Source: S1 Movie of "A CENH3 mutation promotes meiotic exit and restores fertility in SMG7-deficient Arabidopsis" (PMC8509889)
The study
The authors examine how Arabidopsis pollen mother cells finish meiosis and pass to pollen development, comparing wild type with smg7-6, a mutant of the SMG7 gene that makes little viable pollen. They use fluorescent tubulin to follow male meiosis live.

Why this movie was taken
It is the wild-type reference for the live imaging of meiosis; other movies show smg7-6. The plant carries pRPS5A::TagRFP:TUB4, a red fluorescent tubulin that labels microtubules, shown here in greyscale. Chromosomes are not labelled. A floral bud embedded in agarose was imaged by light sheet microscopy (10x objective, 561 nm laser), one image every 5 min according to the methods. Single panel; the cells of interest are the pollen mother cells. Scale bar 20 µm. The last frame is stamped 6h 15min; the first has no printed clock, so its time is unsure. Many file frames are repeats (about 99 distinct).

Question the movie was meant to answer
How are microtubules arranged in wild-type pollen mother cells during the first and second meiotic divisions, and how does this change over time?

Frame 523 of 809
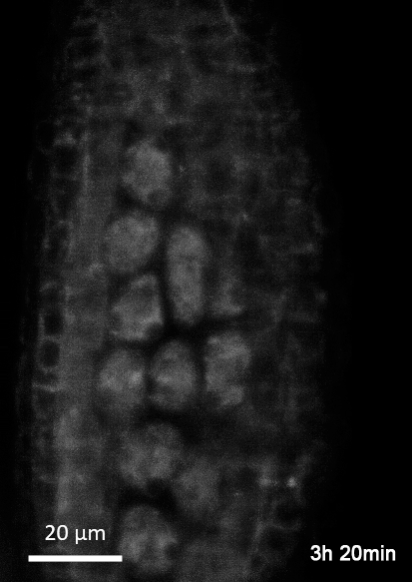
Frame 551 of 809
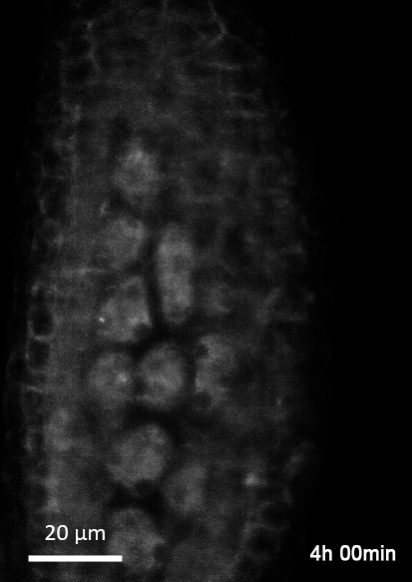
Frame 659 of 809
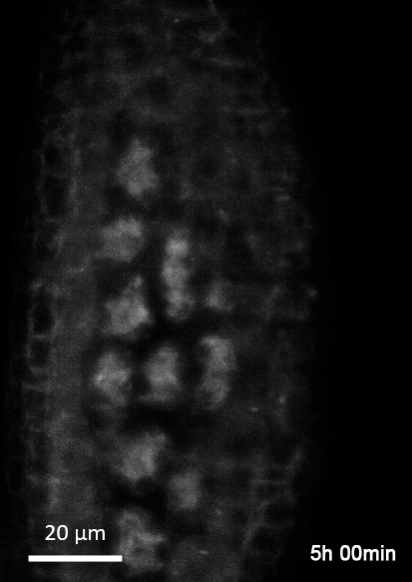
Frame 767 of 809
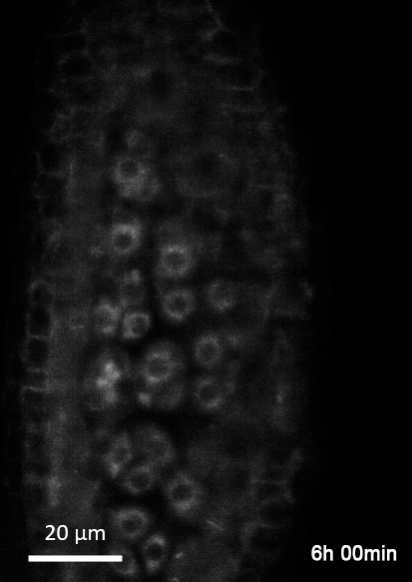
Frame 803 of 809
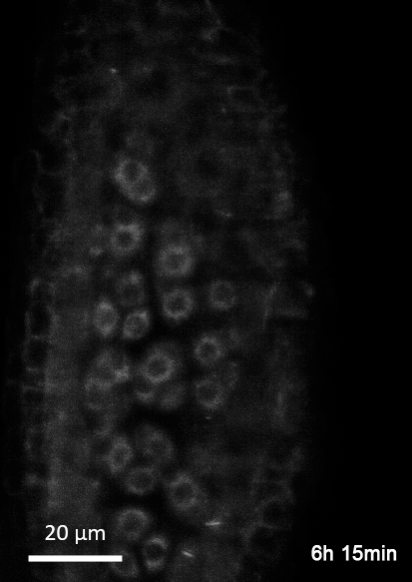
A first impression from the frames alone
The microtubule domain contracts to a central knot before separation, then spreads again to about the original cell width. Seen: from about 4h20 the tubulin-filled area of the middle cell narrows, to roughly half its width by 5h20. By 5h50 diffuse tubulin and a nuclear ring again fill a body at least as wide as the earlier meiocyte. The left-hand cell does the same later: a narrow bright knot at 5h40-6h00 becomes wide dim compartments by 6h15. Inference: ingrowing callose alone should not reverse in width, so the narrowing in notes 15-16 may largely be withdrawal of microtubules from the cortex and nuclear flanks into the shared inter-nuclear cytoplasm, followed by quick release when the products separate. This would be a distinct pre-cytokinetic microtubule state rather than passive squeezing. Rounding of the products or a focus change could also widen the section.

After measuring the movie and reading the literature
Tubulin gathers centrally before pollen mother cells divide
In all ten wild-type pollen mother cells measured, bright tubulin draws in to a smaller core before the cell splits in four; the core then fades (over about 20 min in the two cells timed), leaving dimmer tubulin around the new nuclei across much of the old cell area.

Limits first: there is one wild-type movie, one colour and one plane. No membrane, callose or cytosol marker was imaged, and microtubules were not disturbed. Whether tubulin withdraws from a cell that keeps its size therefore cannot be decided here.

After meiosis II, four nuclei share one cytoplasm for about three hours before walls cut it into a tetrad. The first reader saw tubulin draw in to a knot and then spread again.

The contraction is real: in 10 of 10 cells the bright area falls to 24-52% of its earlier value, with an out-of-sequence frame removed. The middle cell goes from 8.0 to 5.1 um wide, and the left cell from 9.1 to 4.2 um. Five cells release at secure, differing times over nominally 25 min; the other four of nine coincide with imaging steps.

The re-spreading needs narrowing. Relative to each frame's own peak, the two cells return to 7.8 and 8.4 um, but by half-maximum area only 3 of 10 cells regain 80%. Dim area above a fixed level of 25 rebounds by more than 10% in 4 of 7 cells. Area above 40 ends lower than before release in 7 of 7, with brief rebounds in two. So dim tubulin spreads; bright tubulin does not return.

Is this squeezing or redistribution? Bright area falls more than the outline in 10 of 10 cells and the peak rises in 10 of 10, which favours concentration. But the outline also shrinks by 8-52%, and in-plane total drops in 9 of 10, so compaction and movement in depth contribute or could. At release the knot-facing side of the nuclear position dims at 8 of 8 positions while the far side is unchanged on average, so what changes is chiefly loss of the centre. Against a simple picture, only 2 of 8 positions are dark throughout; four, including the middle cell's, were bright before, so a nucleus may have moved into plane there.

The best reading is consolidation and then disassembly of the known phragmoplast-like radial array, seen in fixed cells and, with this same reporter, live (PMC6559805). What remains new is the measurement in ten cells. The source paper reports only the 203-min delay, and Fig 3A skips the knot.

The mutant movie S2 shows no sustained contraction in six cells, but one cell falls below half at the last frame, so the control is weak. A distinct, wall-independent microtubule state is possible but untested.

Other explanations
1. Compaction or callose ingrowth as the main cause, about 18%. For: outline falls 8-52% and widens again; notched star shapes form. Against: bright area falls more than outline in 10/10 and the peak rises. It probably contributes in most cells.
2. Focus change or nuclei/tetrads moving into plane as the main cause, about 12%. For: in-plane total falls in 9/10; 4/8 ring positions were bright before release, including the middle cell (core 78 at 721, 39 at 757); a common step at 677. Against: all ten cells contract, and 5 cells release at secure, differing times (731-775). For the middle cell's own re-widening this is a serious alternative.
3. Threshold effect alone, about 5%. Against: the contraction is also seen at fixed level 25 (20-34% fall in 7/7). The rebound does depend on threshold.
4. Repeated or spliced frames: excluded as the cause; the trend persists without frame 605.

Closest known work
Nearest: PMC6559805 (opened in passages). Same reporter, live; cell shape goes circular, triangular, tetrad while microtubules go from phragmoplast-like structures (state 14) to tetrad (state 15). Left as new: the measured contraction in 10 cells and dim rebound; its figures and videos were not viewed, so they may show the same thing.
PMC3084865 (opened): fixed wild-type radial arrays at telophase II/pre-cytokinesis; asymmetric bundles in a separase mutant; no dynamics.
PMC7181631 (opened): radial arrays as internuclear phragmoplast-like structures on which callose walls depend; no time course.
PMC9467646 (opened): radial arrays needed for cytokinesis, disorganised in ams; fixed.
PMC10998459 (opened): Arabidopsis male meiotic cytokinesis is centripetal; no tubulin dynamics in the passages read.
PMC7012603 (opened): light-sheet method. PMC12589714 (opened): meiosis II spindle positioning.
PMC3676507, a review of plant male meiotic cytokinesis, was unavailable.

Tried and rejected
Whole-anther focus change (rejected on 5 secure staggered releases; the earlier 4 of 9 do not count). Misplaced frame as cause. Blur: shoulder grows in 4/5 cells, not L, and cannot prove cytoplasm there. Net outward movement of tubulin: far side unchanged on average over 8 positions, but brief rises occur.
smg7-6 S2 as a negative control, frames 701-921, 6 cells: areas fluctuate (a 32-71, b 29-53, c 30-58, d 24-43, e 17-46, f 36-64 um2). One cell, e, drops to 17 at the last frame, under half its start (41), and d ends at 24, so this is not a clean negative; windows are crowded. S3 too dim and crowded to measure.

